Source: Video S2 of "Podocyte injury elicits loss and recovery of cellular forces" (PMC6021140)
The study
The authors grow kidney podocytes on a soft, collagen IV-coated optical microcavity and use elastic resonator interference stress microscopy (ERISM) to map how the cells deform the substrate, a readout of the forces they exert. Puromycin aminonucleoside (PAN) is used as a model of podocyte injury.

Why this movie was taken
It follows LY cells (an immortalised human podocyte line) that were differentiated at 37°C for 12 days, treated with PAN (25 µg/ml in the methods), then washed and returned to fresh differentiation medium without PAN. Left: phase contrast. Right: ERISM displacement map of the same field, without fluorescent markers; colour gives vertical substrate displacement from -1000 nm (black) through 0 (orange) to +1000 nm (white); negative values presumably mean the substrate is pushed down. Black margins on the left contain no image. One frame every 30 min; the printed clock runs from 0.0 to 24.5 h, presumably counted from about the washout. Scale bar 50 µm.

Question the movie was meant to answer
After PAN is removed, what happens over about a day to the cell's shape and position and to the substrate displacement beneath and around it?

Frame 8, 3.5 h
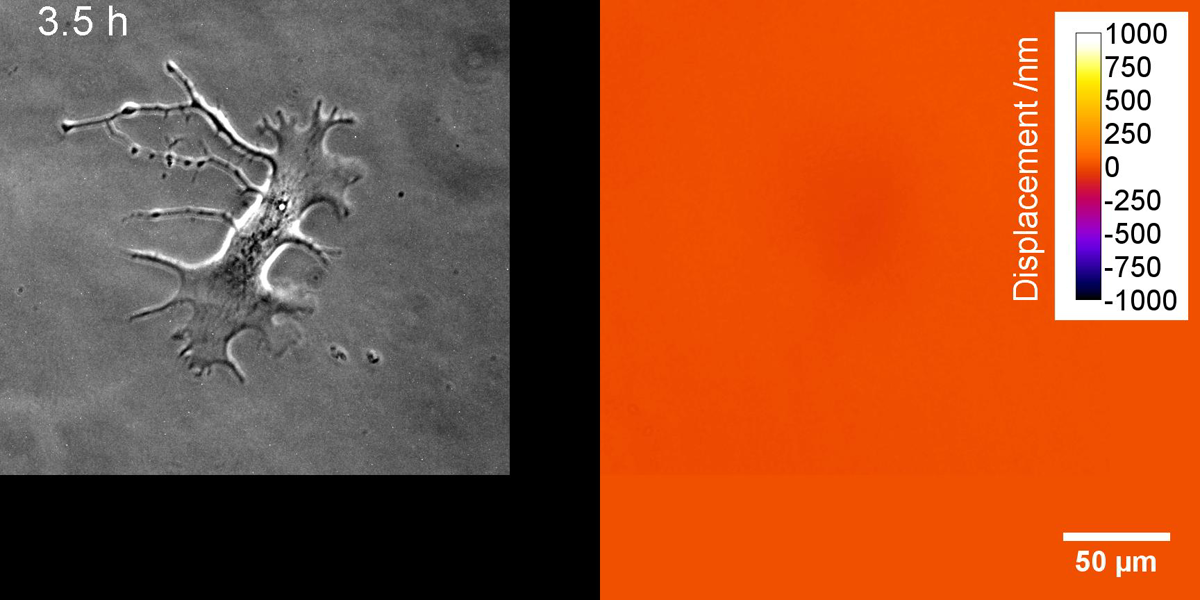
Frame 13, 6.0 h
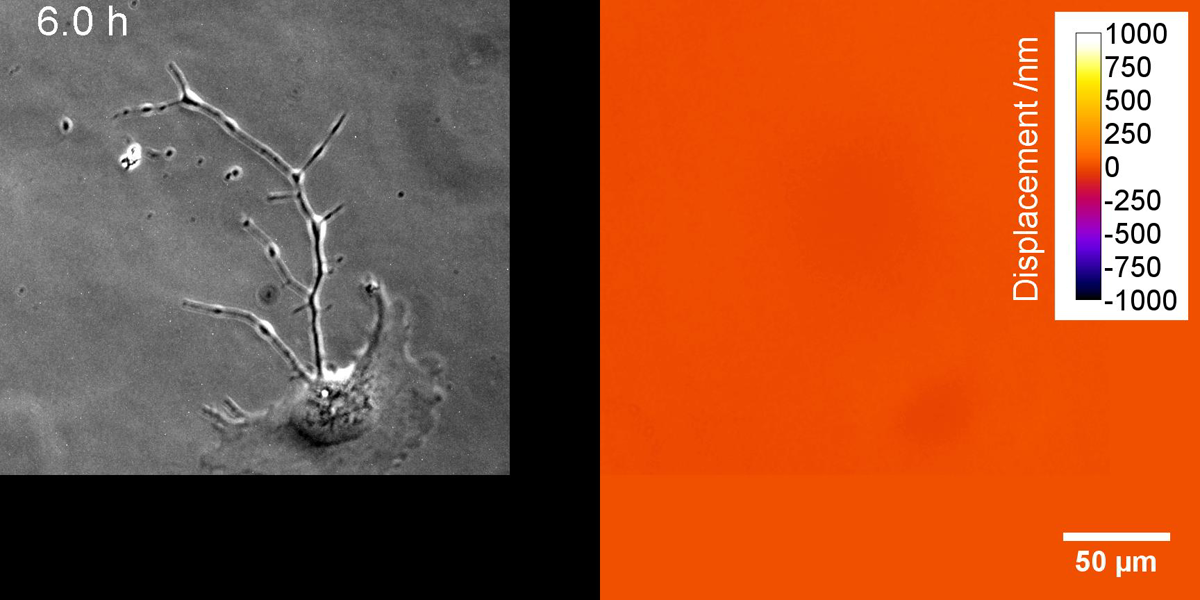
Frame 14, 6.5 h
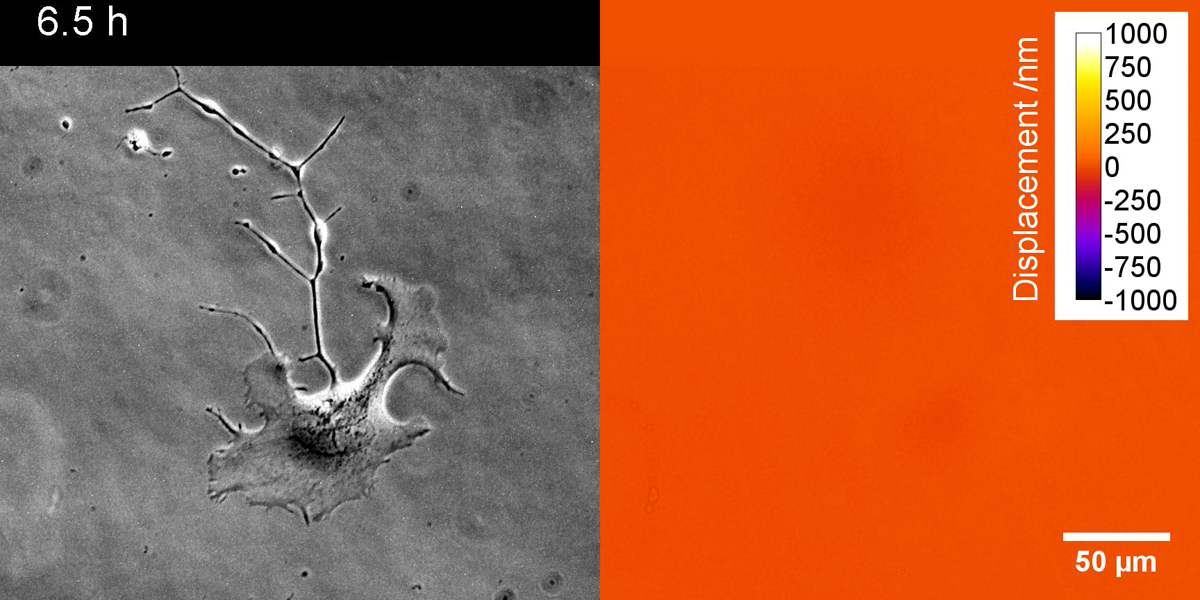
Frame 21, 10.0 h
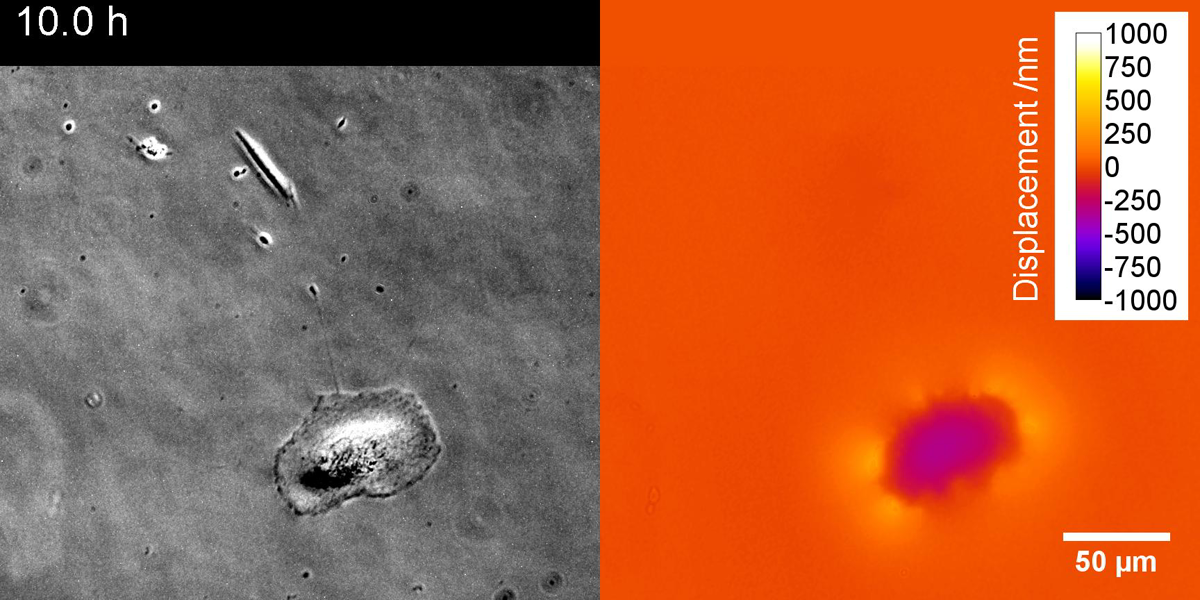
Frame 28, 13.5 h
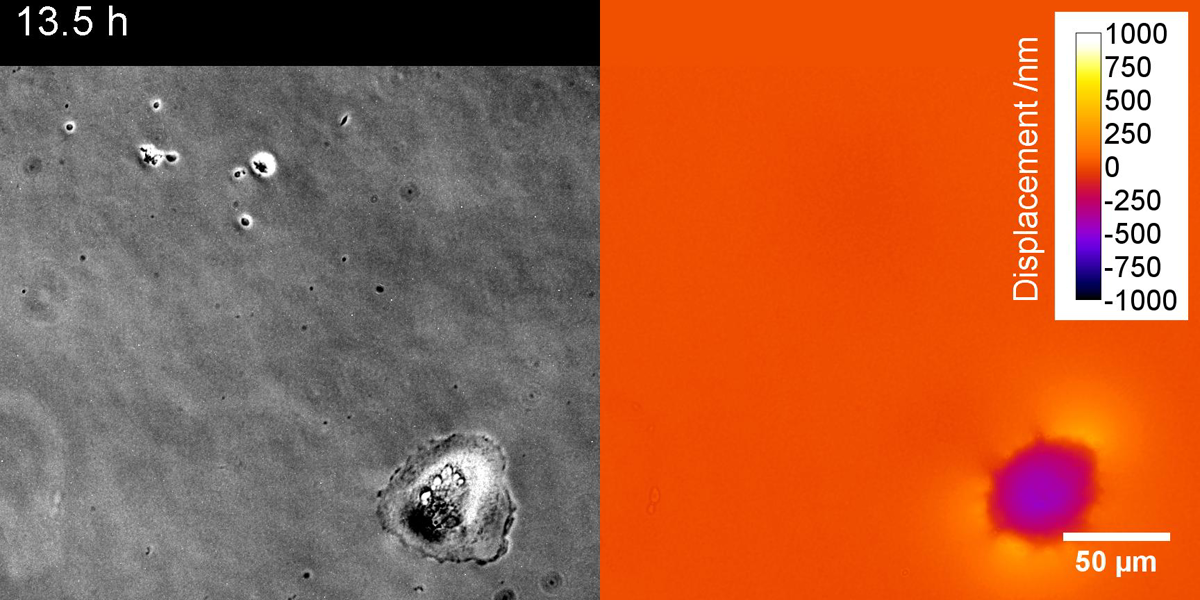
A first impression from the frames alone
Force returns as a switch: marginal uplift in a spread cell, then a footprint-wide shallow depression, then deepening at nearly constant size. The notes report uplift at opposite ends from 8.0 h. At 9.0 h the map shows a shallow, sharp-edged depression matching the whole outline, thin lamella included, unlike the earlier nucleus-sized dip. At 9.5 h it has shrunk with the cell, and by 10.0 h it is several times deeper with little further change in outline. A nucleus pressed down by cortical tension does not easily explain a depression under the lamella. Inference: adhesions engage around the entire rim first, and myosin load rises afterwards, perhaps with positive feedback (bistable clutch). The half-hour interval limits the ordering.

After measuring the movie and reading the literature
Injured kidney cell shrinks as grip returns
In one podocyte filmed after a toxin was washed away, the soft base first dimpled shallowly and evenly under most of the cell while the cell was shrinking to less than half its area, and in the following half hour the dimple deepened more than threefold in a cell that had stopped shrinking.

Missing and adverse tests first. No adhesion or myosin marker, inhibitor, mock wash or faster LY imaging exists in these files, so cause and mechanism are untested. The one available repeat went against the sequence: 0 of 2 mouse washout cells showed a footprint-wide shallow dip that then deepened at constant size. What follows is about one LY cell.

For eight hours after washout this podocyte is spread but nearly silent. At 6.5-8.0 h the only dip lies under the nucleus; the lamella reads 0.0-0.6 nm, so contact alone leaves no trace. At 8.5 h weak rim uplift and lamella depression appear together. At 9.0 h the dip is shallow and even: lamella -15, perinuclear -18 nm, with 84% of the interior below -5 nm. The ratio of outer to central depth is 0.86-0.97 across six outline settings, then 0.61-0.69 and 0.41-0.59 in the next two frames, while the deepest point moves from 3-6 um inside the edge to 21-25 um. The reader was right that a pressed nucleus does not explain this onset. A second flatness measure did not separate the frames, because of one deep edge spot, and the flat shape lasts a single frame.

Size matters. From 8.0 to 9.5 h the cell loses 57% of its area while volume rises to 136 um3; from 9.5 to 10.0 h area is constant and volume reaches 451 um3. So only the last step is deepening at constant size.

The switch idea is weak. The LY rise spans four frames. Mouse cells at 10-min sampling ramp over about an hour. One starts in patches along its outer border, agreeing with an edge start, but it deepens first and extends later; the other has no such start. Mouse cells gain area in recovery, and one of three recovering LY cells also gains area as force begins, so compaction is not general. Force loss in S1 is bowl-shaped, not a mirror image.

The likeliest account is ordinary contraction resuming through edge adhesions, since rim uplift with body compression is read that way in ERISM work. Spreading fibroblasts show a fivefold force rise on entering their contractile phase. The source plots this cell's volume and area and shows a shallow 10 h dip, without describing the spatial sequence. Three of four LY cells lose area near 8-11 h, so a shared trigger remains possible. What is left as new is a one-cell description: an even, edge-deepest first dip during compaction, then loading at fixed area.

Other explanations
1. Bistable clutch switch with positive feedback, about 0.07. For: 3.3-fold rise in 30 min at fixed area. Against, the test came out against it in mouse: at 10-min steps 0 of 2 cells jump; volumes ramp 1, 8, 24, 34, 41 um3 (80-120 min) and 1, 5, 10, 22, 30, 48, 63, 70 um3 (100-170 min). In LY the rise spans four frames. No hysteresis test exists; a different cell type cannot exclude it in LY.
2. Passive concentration of an unchanged load on a smaller footprint, about 0.05. For: onset coincides with shrinkage. Against: volume rises 8-fold during shrinkage and 3.3-fold after it.
3. Nucleus pressed down by the cortex, about 0.07 for the onset. Fits 6.5-8.0 h and perhaps part of the later bowl; not f19, where lamella and perinuclear depths are similar and the deepest pixel is at the edge.
4. Optical contact, drift or colour artefact, about 0.03. Against: f14-17 null, 4-5 nm background.
5. Spontaneous contraction unrelated to washout, or a dish-wide event near 9-10 h, about 0.2 as the trigger (compatible with the mechanism above). For: Fig. 5D shows three of four LY cells losing area near 8-11 h, including the one that dies. Against: the blue cell does not. No mock wash.

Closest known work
Nearest opened: PMC2581916 (Dubin-Thaler 2008): spreading fibroblasts protrude at very low traction, then a 5-fold force rise marks the contractile phase. Same: spread low-force state, then a sharp rise. Differs: fresh spreading, minutes, pillars.
PMC6021140 (source, opened): same cell, volume and area plotted, 10 h dip shown.
PMC12159891 (2025, passages opened): ERISM on mouse podocytes; nephrin clustering raises indented volume, peak 30-90 min, with adhesion signalling. Differs: receptor stimulus, cells already exerting force.
PMC8760330 (passages opened): central compression with rim pulling as contraction fingerprint; RPE1 cells.
PMC9989885 (passages opened): RhoA activation raises strain energy on fixed patterns, sigmoid without bistability.
PMC9448780: search abstract only; bistable fibroblast phenotype.
Left as new: in one recovering LY podocyte, the flat, edge-deepest first dip during compaction, then loading at constant area.

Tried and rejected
- Legend pixels in the first background ring (SD about 50 nm, false 690 nm uplift); redone.
- Uplift at 8.0 h: marginal.
- Contact artefact: lamella null at 6.5-8.0 h; the same measure detects f19.
- My earlier statement that S4 dip area grows with depth used a fixed -10 nm cut, which grows with depth by itself. Threshold-free area: lower-right deepens to -55 nm by 120 min, then stays near -40 to -47 nm while half-depth area rises from about 480 to about 1000-1290 um2. That is depth first, extent later: the opposite order to the claim.
- Lower-right early map is unrelated to its final map inside the final footprint (correlation -0.2 to 0.04 until 150 min); top-left resembles its final map from the start (0.65-0.85).
- S1 mirror: volume 1306, 827, 434 um3 (6.0-7.0 h) with area 3794-4385 um2, bowl-shaped; residual broad dip; clipping near -1000 nm before 6.5 h.
- S3 viewed, not measured.
- Searches 19, 20, 21, 25, 26, 27, 29, 30, 37 found no paper describing this onset sequence.

